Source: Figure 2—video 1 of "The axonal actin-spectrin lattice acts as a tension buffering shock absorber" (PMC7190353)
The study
The authors pull on single axons of chick dorsal root ganglion neurons in culture with a home-built force apparatus, measure the force as the axon is held at set strains, and ask what the different parts of the cytoskeleton contribute.

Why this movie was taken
It shows the basic stretching experiment. The neurons come from 8–9 day chick embryos, usually grown 2 days on glass; no drug is mentioned for this movie, so the axon is presumably untreated. One panel, greyscale transmitted light, no fluorescent marker. The thin line running top to bottom is the axon. The dark disc with a bright centre is the tip of an etched optical fibre used as a cantilever, seen end-on; laser light leaves through it. It pulls the axon sideways near its mid-point in successive strain steps, and a feedback loop holds the strain constant after each step. Done at room temperature (25–26 °C). Scale bar 20 µm. No clock is printed and the frame interval is not given.

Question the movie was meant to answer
What happens to the axon and its two ends while it is pulled in strain steps and held?

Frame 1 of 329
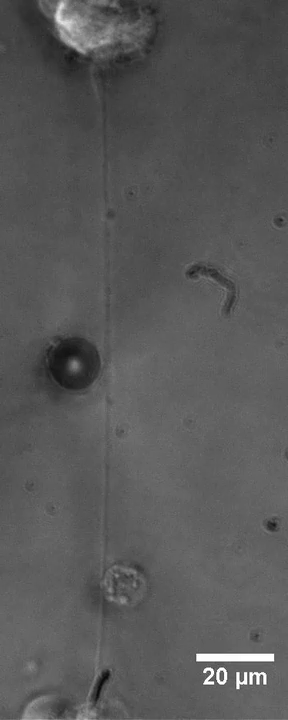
This is a single sensory axon from a chick dorsal root ganglion, strung for roughly 160 µm between a large cell body or cell cluster at one end and a rounded, partly cropped cell at the other. From other work, such an axon is a slender membrane tube around bundled, crosslinked microtubules and neurofilaments, with a cortex of actin rings joined by spectrin tetramers. Myosin motors working on actin help keep it under tension at rest, while attachments at its two ends carry that load.

The experiment will stretch the axon sideways in steps and hold each strain. At constant strain, a purely elastic axon would keep its force, whereas crosslinks that detach or protein domains that unfold would let it decay; active contraction could raise it again. Force itself cannot be read from these images.

For now the axon appears essentially unloaded by the fibre, which sits beside its mid-region, at or close to contact, without visibly bending it. The axon runs nearly straight with no slack, consistent with some resting tension, and is thin and fairly even apart from a few small thickenings or attached particles. A round cell lies against it nearer the cropped end, and could be an extra attachment point; whether it adheres will show once pulling begins.

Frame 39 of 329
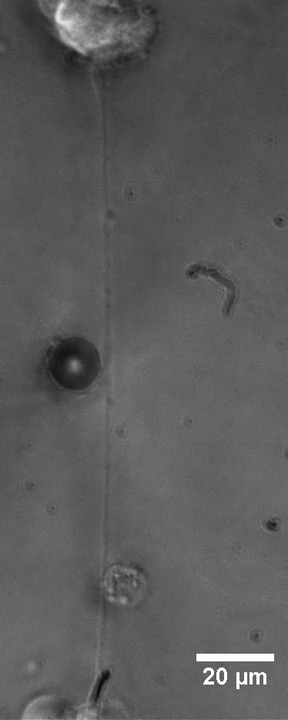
The axon is still at rest: over these 38 frames the fibre has not begun to pull, and the axon's straight course and both end attachments hold their positions. This is the unstrained baseline. Any resting tension is evidently balanced by its anchorages, since neither end creeps inward and the mid-region neither sags nor bends. A balanced axon can still be active inside, with motors pulling and crosslinks turning over, but nothing at this resolution reports that.

The small thickenings along the axon also stay in place, so over this interval they behave like fixed swellings or attached particles rather than organelles in rapid transport. That makes them possible landmarks for seeing how stretch is shared along the axon once loading starts. The round cell beside it has not moved either, which leaves open whether it is attached to the axon.

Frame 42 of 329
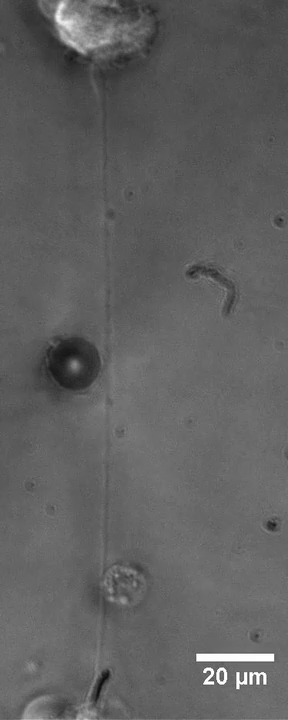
The axon stays at rest through these few frames. The fibre still sits beside its mid-region without bending it, and the axon runs on the same nearly straight course between two ends that have not shifted. The small thickenings keep their spacing, so no stretch of the shaft can be detected, and the round cell beside it has not moved either.

The axon looks slightly different where it leaves the large cell body, but the whole field brightens by about 6% at the same moment while the cells keep their positions and internal texture. A change in illumination is therefore a more likely cause than peeling or remodelling at that attachment. The baseline still fits an axon whose resting tension is balanced by its anchorages. How its cytoskeleton and attachments carry added load remains untested until the fibre pulls.

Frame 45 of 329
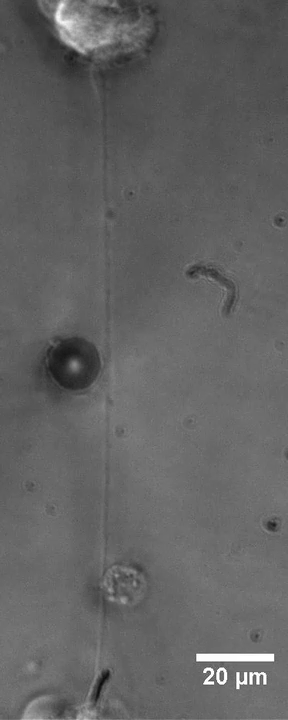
The axon has still not been loaded. The fibre lies alongside its mid-region without deflecting it, both ends hold their positions, and the thickenings keep their spacing, so neither the shaft nor its anchorages show any detectable yielding. The axon's contrast shifts slightly near the large cell body, but the whole field brightens by a further 2% or so, which again points to illumination rather than remodelling.

The granules in the round cell next to the axon also keep their arrangement, so that cell shows no sign of crawling or pulling on the axon here. This stillness extends the unstrained reference and fits a steady balance between resting tension and adhesion at the two ends. It cannot separate active motor tension from passive elastic tension, because both would hold the axon equally straight.

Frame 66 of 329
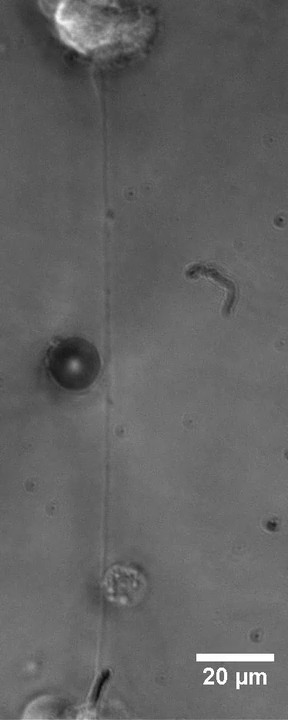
The axon did not visibly change over these 21 frames. It is still in its unstrained state, with the fibre stationary beside its mid-region, the shaft nearly straight, and both end attachments and the small thickenings in place. The round cell keeps its outline and its main granules hold their arrangement, so it is not visibly spreading, crawling or dragging the axon.

The shaft also stays fairly even in calibre, with no new swellings. In other work, axons often bead when their microtubules are lost or when membrane tension rises sharply, so the even calibre is consistent with an intact internal scaffold, though it does not prove one. The axon therefore enters the pulling steps without visible slack, drift or injury, and a later change in its shape or ends that follows fibre movement can reasonably be attributed to the imposed strain.

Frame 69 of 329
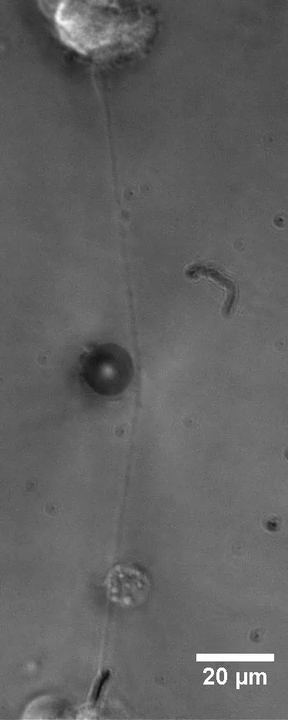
The axon has taken its first visible load. Between two successive images the fibre pushes its mid-region sideways by nearly 9 µm, and the shaft becomes two fairly straight arms meeting at the fibre. Both ends hold to within about 0.1 µm, so the deflection must lengthen the axon, by only about 1% from its geometry. Tension presumably rises at once as membrane, actin–spectrin cortex and crosslinked microtubules share the load; in other axons, fast stretch raises tension immediately and it then relaxes slowly [PMC5660205]. Force cannot be seen here.

The thickenings swing sideways with the shaft, so they belong to the axon or are stuck to it. The shaft crosses the glass without snagging, which suggests that adhesion is concentrated at the ends.

The round cell shifts the same way by slightly under 1 µm while the cells at both ends stay put, so it is probably attached to the axon or pushed by it, and held only loosely by the glass. The axon shows no beading, peeling or thinning; how it relaxes will depend on the hold.

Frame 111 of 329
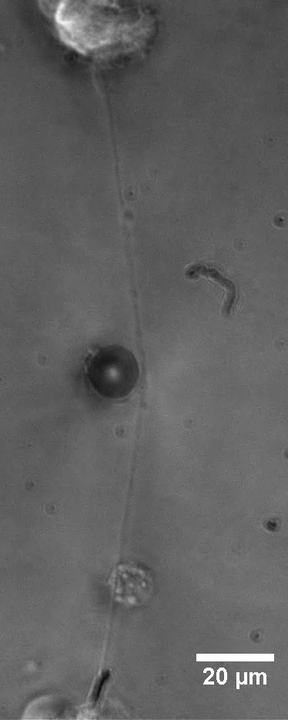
The axon finishes its first small stretch and is then held at nearly constant strain. The fibre pushes its mid-region a little over 1 µm further by frame 72, then stays put to within about 0.2 µm through frame 111. Frame 69 therefore probably caught the step just before its end, though a separate tiny step is possible.

Throughout the hold both arms remain straight and both ends stay anchored, so the axon has not gone slack and its adhesions are not visibly slipping. The round cell shifts by about 1 µm, mostly with the axon, and then nearly stops, which keeps open that the two are attached.

A still axon need not be mechanically idle. With the feedback fixing its length, tension could be falling as crosslinks detach or spectrin repeats unfold, without the shape changing. Such relaxation is plausible, but only the force record could show it. The shaft shows no progressive beading or thinning, so this mild strain causes no visible damage.

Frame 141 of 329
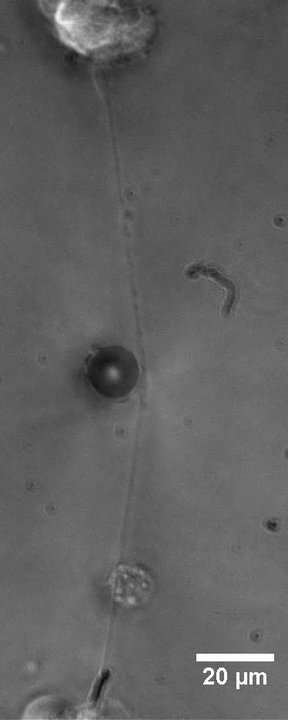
The axon remains in its first hold: the fibre does not move over these 30 frames, both arms stay straight, and neither end slips or peels. Its strain is therefore steady, so any fall in tension now would come from rearrangement inside the axon rather than from shortening or a yielding anchorage. Such a fall probably involves spectrin repeats unfolding or crosslinks letting go while the attachments keep their grip, but the images cannot show it.

The round cell keeps its new position and its granule pattern, so it neither creeps further along with the axon nor pulls back.

The arm nearer the large cell body carries a row of faint dark spots beyond its main thickening. They were already there before loading and keep their places through this hold, so they behave as fixed swellings or parked organelles rather than new swelling or cargo in transit. There is no widespread beading, so the mild stretch still appears well tolerated.

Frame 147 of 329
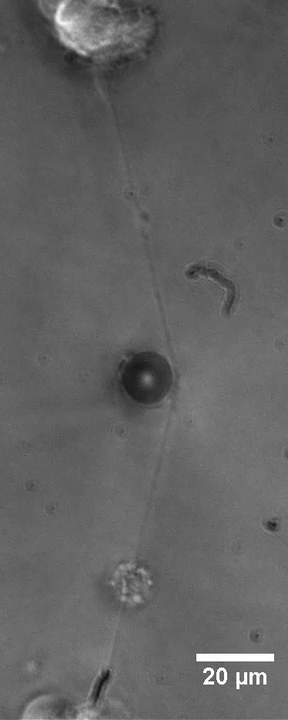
The axon takes a second, larger strain step. Between frames 142 and 147 the fibre drives its mid-region about 9 µm further sideways, and frame 144 catches it blurred in mid-move; the whole axon lengthens from roughly 1% to 3% beyond its resting length. Both arms are straight again and both ends hold on, with the shaft pivoting just outside the large cell body. That cell body is drawn about 0.2 µm toward the fibre, while the far cell does not move. Tension presumably jumps because membrane, actin–spectrin cortex and microtubule crosslinks have had little time to rearrange.

The stretch is not shared evenly. The fibre also moves about 1.5 µm along the axon, away from the large cell body, so nearly all the added length falls on the arm toward that cell body. The axon cannot be sliding freely round the fibre, because a thickening just beyond the contact is carried along with it.

The axon moves about 3 µm across the round cell, which follows by only about 1 µm while its granules rearrange, probably because contact rolls or deforms it. Firm attachment, which I favoured earlier, now looks less likely. There is no obvious beading or thinning.

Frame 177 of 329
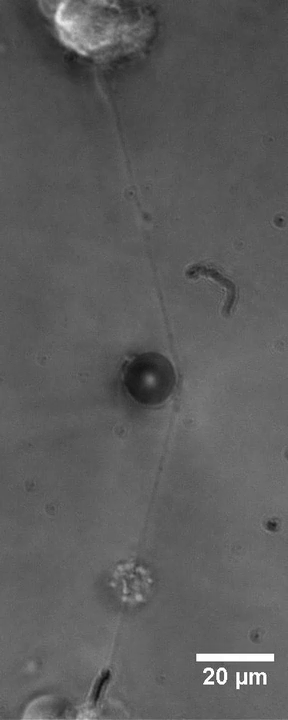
The axon takes up a last small part of the second stretch and is then held. The fibre carries its mid-region slightly less than 1 µm further, mostly by about frame 160, adding only about 0.2% strain, then almost stops. A similar late advance followed the first step. It could simply be the step finishing, or the axon may resist less as it relaxes, letting the flexible fibre move forward until feedback stops it.

Both arms stay straight and both ends hold, with the shaft still bending at the same place just outside the large cell body, so adhesion there is not visibly peeling. Any fall in tension during the hold probably comes from inside the axon, through spectrin unfolding or crosslinks detaching.

The faint dark spots on the arm toward the round cell sit at the same spacing as in the first hold. They are therefore fixed features of the axon, not beads raised by this stretch. The round cell's outline stays in place.

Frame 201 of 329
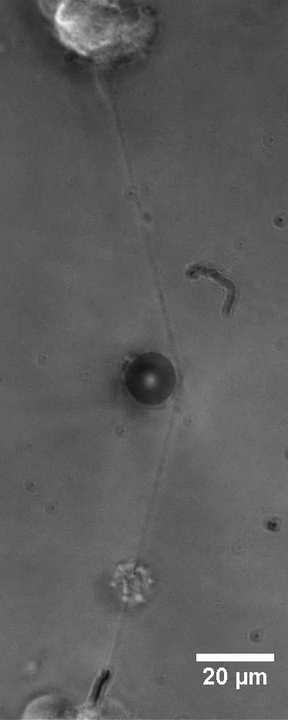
The axon stays in its second hold, at about 3% strain, with no visible change in length over these 24 frames. The fibre has almost stopped advancing, both arms remain straight, and neither end slips or peels. The late forward movement seen after this step has therefore essentially finished, and the anchorages bear a sustained load without visible creep. Any tension still being lost would have to come from inside the shaft, probably from spectrin repeats unfolding or crosslinks turning over, but a constant shape cannot show whether force is falling or already steady.

The faint dark spots on the arm toward the round cell keep their positions and do not grow, which argues against stretch-induced beading and against cargo in transit. The round cell stays in place, and its slight granule changes are no larger than the frame-to-frame variation.

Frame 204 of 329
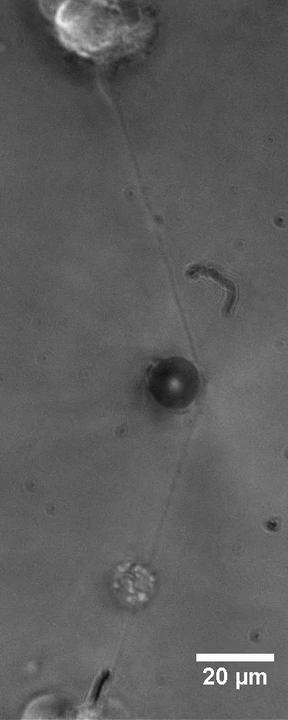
The axon takes a third strain step and again responds by lengthening rather than pulling free. Between frames 202 and 204 the fibre drives its mid-region about 6 µm further sideways, raising overall strain from roughly 3% to 5%. Because axons resist more when stretched quickly, tension presumably jumps before crosslinks can detach or spectrin repeats unfold.

Both arms stay straight. The thickening midway along the arm toward the large cell body swings about 3 µm, half the fibre's movement, as expected if that arm pivots near its anchorage. It is also carried about 0.7 µm along the axon, toward the fibre, so the part between it and the cell body is being stretched. The cell body gives a little: it is drawn about 0.3 µm toward the fibre and its short emerging segment swings slightly, but there is no clear peeling. The opposite end holds.

The round cell is nudged by about 0.8 µm while the axon shifts about 2 µm across it, suggesting loose contact or weak adhesion rather than a firm anchor. No beading or break appears.

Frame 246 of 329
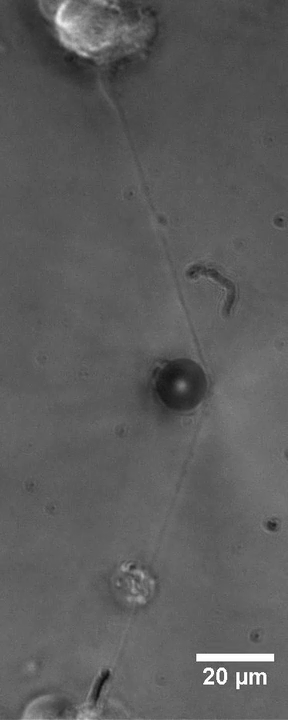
The axon completes its third stretch in a slowing approach, then settles into a near-constant hold. The fibre advances a further 1.8 µm or so, nearly half of it by frame 211 and only about a fifth after frame 225, taking strain from roughly 5% to 5.5%. This late advance is larger than the earlier two. Its decelerating course fits an axon that yields viscoelastically as crosslinks detach or spectrin repeats unfold, letting the flexible fibre move forward, but the feedback loop approaching its target could look the same.

The cell body, shifted during the step, does not creep further, and the far end holds, so the late length comes mainly from the shaft, with no evident beading or thinning. That length is unevenly shared. By now the portion between the large cell body and a thickening just beyond the fibre is roughly 9% longer than at rest, against about 2% for the rest of the axon.

The round cell shifts about 0.5 µm more, mostly early, while its granules rearrange, perhaps through rolling under the axon, internal motion or slight refocusing.

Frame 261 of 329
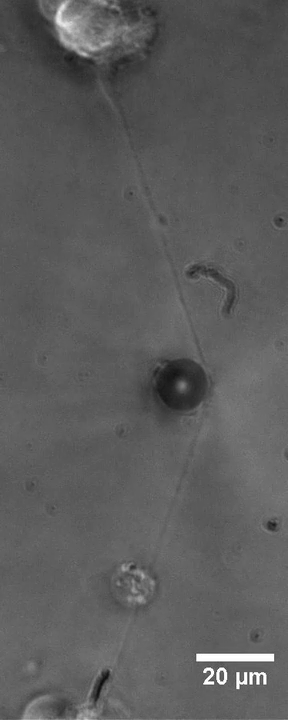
The axon holds its third stretch, at about 5.5% strain, with no detectable change in length over these 15 frames. The fibre has stopped advancing, both arms stay straight, and the shaft still bends at the same place just outside the large cell body, so the late yielding or feedback approach seen after this step has ended. Neither end slips or peels under the largest sustained load so far.

The thickening midway along the arm toward the large cell body also keeps its place between anchorage and fibre. One stretch of that arm is therefore not visibly lengthening at the expense of another, although a single landmark is a coarse test. Any continuing fall in tension would probably come from molecular changes too small to see, such as spectrin repeats unfolding or crosslinks turning over.

No beading or thinning develops. The round cell stays put, and its granules vary no more than between neighbouring frames.

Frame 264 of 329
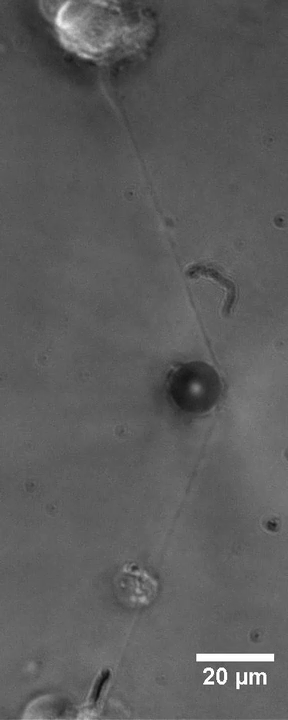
The axon takes its fourth strain step and again lengthens without breaking or pulling free. After resting through frame 262, the fibre drives its mid-region about 3.6 µm further by frame 264, raising overall strain from roughly 5.5% to 7%. Tension presumably jumps again, because so fast a stretch gives crosslinks and spectrin repeats little time to let go.

The midway thickening swings about 1.9 µm, half the fibre's movement, which shows that the arm pivots near the cell body. It is also pulled about 0.7 µm along the axon toward the fibre. Sideways swing alone therefore does not show an even stretch.

The large cell body yields visibly: it is drawn about 0.4 µm toward the fibre, and the short emerging segment swings with it, though nothing clearly peels. The opposite end holds to within about 0.1 µm.

The round cell moves by about 0.7 µm, less than the axon passing over it, again suggesting loose contact. No beading appears.

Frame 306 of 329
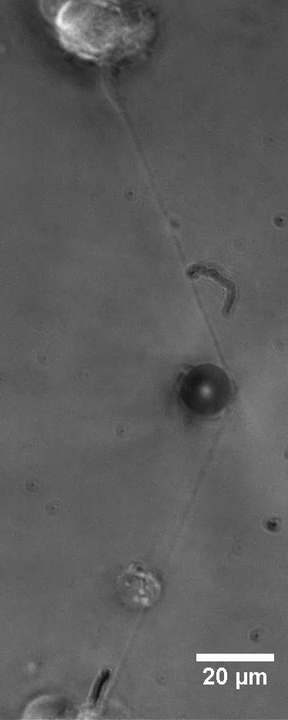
The axon completes its fourth stretch in a slowing approach, then settles into a near-constant hold. The fibre advances another 2.6 µm or so, over half of it by frame 271 and little after about frame 285, taking strain from roughly 7% to about 8%. This is the largest late advance yet. The axon may be yielding viscoelastically as spectrin repeats unfold or crosslinks detach, so the flexible fibre moves forward. However, feedback reaching its target would give the same decelerating curve, and only the force record could separate them.

The midway thickening again shifts about half as far as the fibre, so that arm still pivots near the cell body. The cell body itself moves only about 0.1–0.2 µm further toward the fibre, so most of the late lengthening is in the shaft. Both arms stay straight, and both ends stay attached. No beading or thinning appears.

The round cell moves roughly 0.5–1 µm, mostly early, then stops. That is close to the axon's own shift there, so some adhesion remains possible alongside simple pushing.

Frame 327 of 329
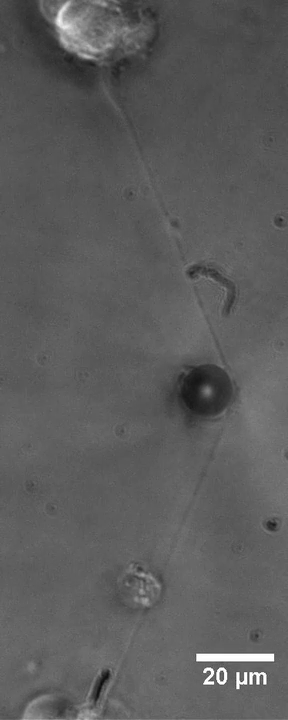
The axon holds its fourth stretch, at about 8% strain, almost without moving. The fibre gains at most 0.2–0.4 µm over these 21 frames, adding roughly 0.1% strain, so the slow advance after the step has essentially ended. Tension may still be relaxing through spectrin unfolding or crosslink turnover, but only the force record would show it.

Both arms stay straight and both ends remain attached, with the shaft still bending just outside the large cell body. The midway thickening keeps its place, so no local yielding is detectable on that arm during the hold. The dark spots along the shaft are those present from the start and have not grown into beads, and the round cell stays put.

Across four steps, then, the axon has lengthened without break, detachment or clear beading. Its two ends differ: the far cell has not moved measurably, whereas the large cell body has been drawn about 1 µm toward the fibre, almost all of it during the steps. The arm on that side has also taken most of the stretch.

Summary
The axon behaves as a tethered cable: its shaft carries tension, and its attachments at the large cell body and the partly cropped cell balance it. From other work, an actin–spectrin cortex surrounds its crosslinked microtubules. No clock is given, so times are frame numbers; each image is shown three times, so a step's true speed is not resolved.

Through frame 66 the axon rests without slack. The fibre then deflects it in four rapid steps (frames 66–69, 142–147, 202–204 and 262–264). Each step is followed by a slower advance and then a near-constant hold. Overall strain, estimated from geometry, reaches about 1%, 3%, 5.5% and 8%. Both arms stay straight, and neither end detaches. The far end does not move measurably, but the large cell body is drawn about 1 µm toward the fibre, stepwise. No clear beading, thinning or break appears by frame 327; in cultured cortical axons, 10–35% stretch also caused no swellings [PMC8785443].

Tension probably jumps at each step and relaxes during the hold, as in other fast-stretched axons [PMC5660205]. Spectrin unfolding or crosslink detachment could cause this, but neither is visible here.

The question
The axon lengthens at each step while both ends stay attached, then keeps a nearly constant length during each hold. Compare frames 66, 147, 246 and 327; the quiet holds are clearest at frames 111–141, 177–201, 246–261 and 306–327. The cropped end shows no detectable slip (under about 0.15 µm). The large cell body yields by about 0.1, 0.2–0.3, 0.5 and 1 µm after the four steps, and hardly creeps during the holds. Minor peeling where the axon leaves it cannot be excluded.

The movie answers the question partly. It clearly shows the shape change and the persistence of the attachments. It cannot show whether force relaxes or which molecules bear it, because it contains no force trace or molecular label. It also contains no unloading. In the paper's companion movie, another axon freed from the fibre straightens within about 4 s, and its cell body moves back by about 1.4 µm, so there the stretch was largely recoverable.

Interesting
1. The stretch is uneven. Measured to a thickening just beyond the fibre, the portion toward the large cell body is about 2.5%, 6% and 9% longer in the first three holds, against roughly 0%, 0% and 2% for the rest. The fibre also moves about 7 µm along the axon and grips it, which explains much of this. Within the stretched arm, the part nearest the cell body lengthens most: cell body to midway thickening grows by roughly 16–21%, depending on whether the cell body's own shift is counted. Confidence: moderate for the unevenness, low for whether the proximal excess is compliance or peeling. Test: pull exactly sideways with several bound beads, and image the adhesions.

2. The persistent bend outside the large cell body suggests a local adhesion or a stiffer proximal segment. Confidence: moderate for the bend, low for its cause. Test: interference reflection imaging, then local detachment.

3. The round cell shifts about 4 µm in total, and its lowest bright granule nearly 6 µm, while the axon sweeps about 14 µm across it from one side to the other. It is probably dragged and rolled by weak contact rather than acting as an anchor, though focus may contribute. Confidence: moderate for loose contact. Test: label its membrane, image in three dimensions, and reverse the pull.

